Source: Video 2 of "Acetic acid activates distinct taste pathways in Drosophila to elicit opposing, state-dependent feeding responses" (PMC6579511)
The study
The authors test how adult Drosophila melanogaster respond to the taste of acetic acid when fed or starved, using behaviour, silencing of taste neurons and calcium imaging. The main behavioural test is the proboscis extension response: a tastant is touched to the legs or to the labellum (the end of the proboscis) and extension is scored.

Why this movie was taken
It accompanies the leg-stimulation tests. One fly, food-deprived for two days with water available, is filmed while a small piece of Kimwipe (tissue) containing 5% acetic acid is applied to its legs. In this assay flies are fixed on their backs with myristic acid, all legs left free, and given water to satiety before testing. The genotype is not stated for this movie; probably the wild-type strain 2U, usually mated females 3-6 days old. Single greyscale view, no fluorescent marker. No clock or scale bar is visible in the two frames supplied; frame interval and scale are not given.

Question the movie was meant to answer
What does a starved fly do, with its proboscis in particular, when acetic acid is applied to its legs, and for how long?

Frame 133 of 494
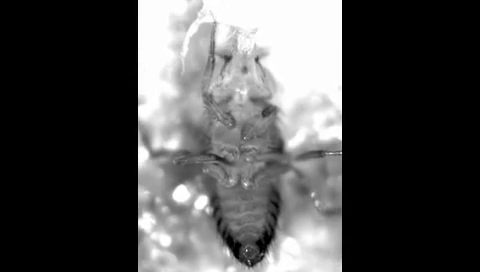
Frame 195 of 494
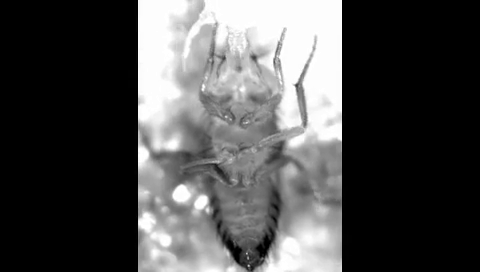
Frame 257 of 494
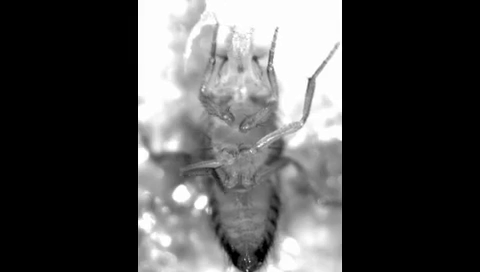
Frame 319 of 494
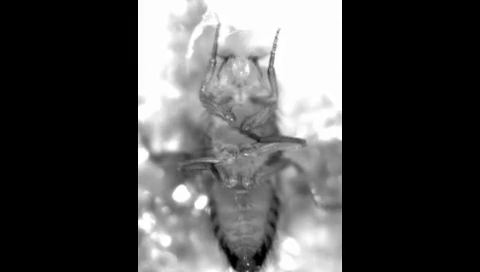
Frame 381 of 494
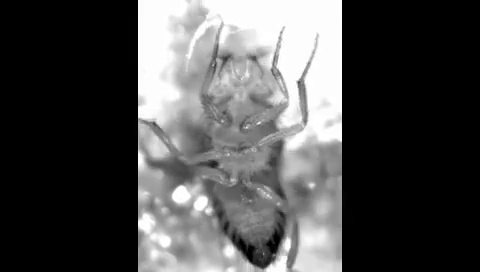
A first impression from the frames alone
Haustellum refolds repeatedly on a rostrum that stays lifted, so one long extension contains a second motor cycle. Seen: after a steady hold (95-165) the glossy distal part draws back at 169, 173, 179, 183, 211-213, 217, 247, 265, 283-285 and 289 and returns each time, while the rostrum's midline spot mostly stays in view. Only at 313-319 does the whole proboscis sink into the oral rim. Established in other work: rostrum and haustellum have separate motor neurons. Inference: tonic drive holds the rostrum while flexor and extensor drive alternates at the haustellum, as in repeated ingestion attempts. A yes/no extension score would miss this. The spot is harder to see at 169 and 183, so the rostrum may dip a little.

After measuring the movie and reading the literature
Drinking fly briefly part-withdraws its mouthpart
In one filmed fly drinking acetic acid from a tissue, the proboscis was pulled part-way back for a split second ten times and put out again, but one camera view cannot tell whether only its outer segment moved.

The deciding test, rostrum and haustellum angles from the side, cannot be run on this movie. What follows is one fly, one drinking bout and one ventral view.

A starved fly on its back receives acetic acid on its legs, puts out its proboscis and holds it against the tissue. The first reader saw the outer segment fold back repeatedly while the inner segment stayed up, and proposed a second motor cycle within one extension.

The brief withdrawals are real: 10 of 10 listed events are visible. Because images are stored twice, each lasts only one or two true images, roughly 70-130 ms at an inferred 30 frames/s, with irregular gaps.

The evidence that the rostrum stays still does not hold. The dark midline spot the reader relied on drops in 10 of 10 events, by 3-9 px, and comes back. Ordinary hold steps change it by at most 2 px (32 steps), and two full retractions by 13 and 10 px. The withdrawals also look like image 311, the first step of a complete retraction, with the same 6 px drop.

That does not prove the opposite. A more proximal patch hardly moves in the events, which favours the reader; but it moves only 1.3-1.5 px in full retraction and not at all at 311, so it cannot tell the two apart. The rostrum zone changes less in the events than in passage images, again leaning toward a haustellum lead. The spot's anatomical identity is assumed. I favour a cut-short partial retraction of both segments at about 50%, with haustellum-led folding at 38%.

The context differs from the reader's. The legend says the fly ingests from the Kimwipe for about 7 s, so these are interruptions of drinking. That they separate sips or swallows is an inference; muscles, neurons and any effect of the acid are untested.

In Video 1, 0 of 1 other movies shows the event, but its single hold is short, it is sampled every third frame, and no drinking is described.

The paper reports the ingestion, notes that repeated extension is common and counts only full extensions; the figures viewed give percentages. PMC5315463 already describes the stepwise, repeatable cycle for sucrose, PMC7316511 describes separate but coupled joints, and PMC9887136 measures sips and the intervals between them. What is left is a small description in one fly: an ordinary detail unless side views show that the outer segment moves alone.

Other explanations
(1) Haustellum flexion on a largely held rostrum (the reader's claim): about 38%. For: the neck patch shifts at most 1.6 px in the events; separate haustellum flexors exist (PMC7316511). Against: the spot the reader used as the sign of a still rostrum drops in 10 of 10 events, and the start of a real full retraction (311) looks the same and also leaves the neck still (-0.1 px), so a still neck does not identify haustellum-only movement. A small spot drop could also be passive coupling of the joints.
(2) Labella closing plus foreshortening: about 10%. For: the gloss texture changes. Against: labellum template drops 6-18 px with the oral rim nearly still.
(3) Wet tissue moved, or compression: about 2%. Against: the grey tissue face behind stays while the labellum leaves it.
Taste rejection as the trigger is untested; no sugar or water drinking movie exists here.

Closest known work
Nearest: PMC5315463 (opened): in starved fixed flies sucrose on the legs drives rostrum lift, haustellum extension, labella extension and spreading, then retraction; steps are individually controlled and active termination is suggested to contribute to repetitive PER. Same: segment-wise repeated cycles. Differs: sucrose; passages read do not describe part-withdrawal within a drinking hold.
PMC7316511 (opened): rostrum and haustellum have separate motor neurons, the haustellum can move independently, joints are also coupled. Same: basis of the reader's inference. Differs: side-view sucrose tests, neuron manipulation.
PMC9887136 (opened): feeding consists of sips and inter-sip intervals, shorter in food-deprived flies. Differs: electrical contact, no segment posture.
PMC9882754 (opened): proboscis probing and labellar touch feedback; no segment tracking in passages read.
Not opened: Itskov 2014 (original sip description).
Left as new: only the description of ten brief part-withdrawals in one fly drinking acetic acid.

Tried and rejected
Leg-only reading: rejected by the legend and the labellum against the tissue. Neck patch as a rostrum marker: insensitive, since full retraction moves it only 1.3-1.5 px. Gloss centroid: failed to separate hold and withdrawal, 51.1 in both. Tissue-grey window as a contact sensor: failed. Labellum template before frame 209 and spot tracking at 315-317: unreliable. Thorax patch as drift control: hit the search limit. Occiput patch: unreliable at 173, 313 and 329 (scores 0.69-0.77). Regular rhythm: not supported. My earlier statement that Video 1 has no held extension was too strong: it has one short hold.

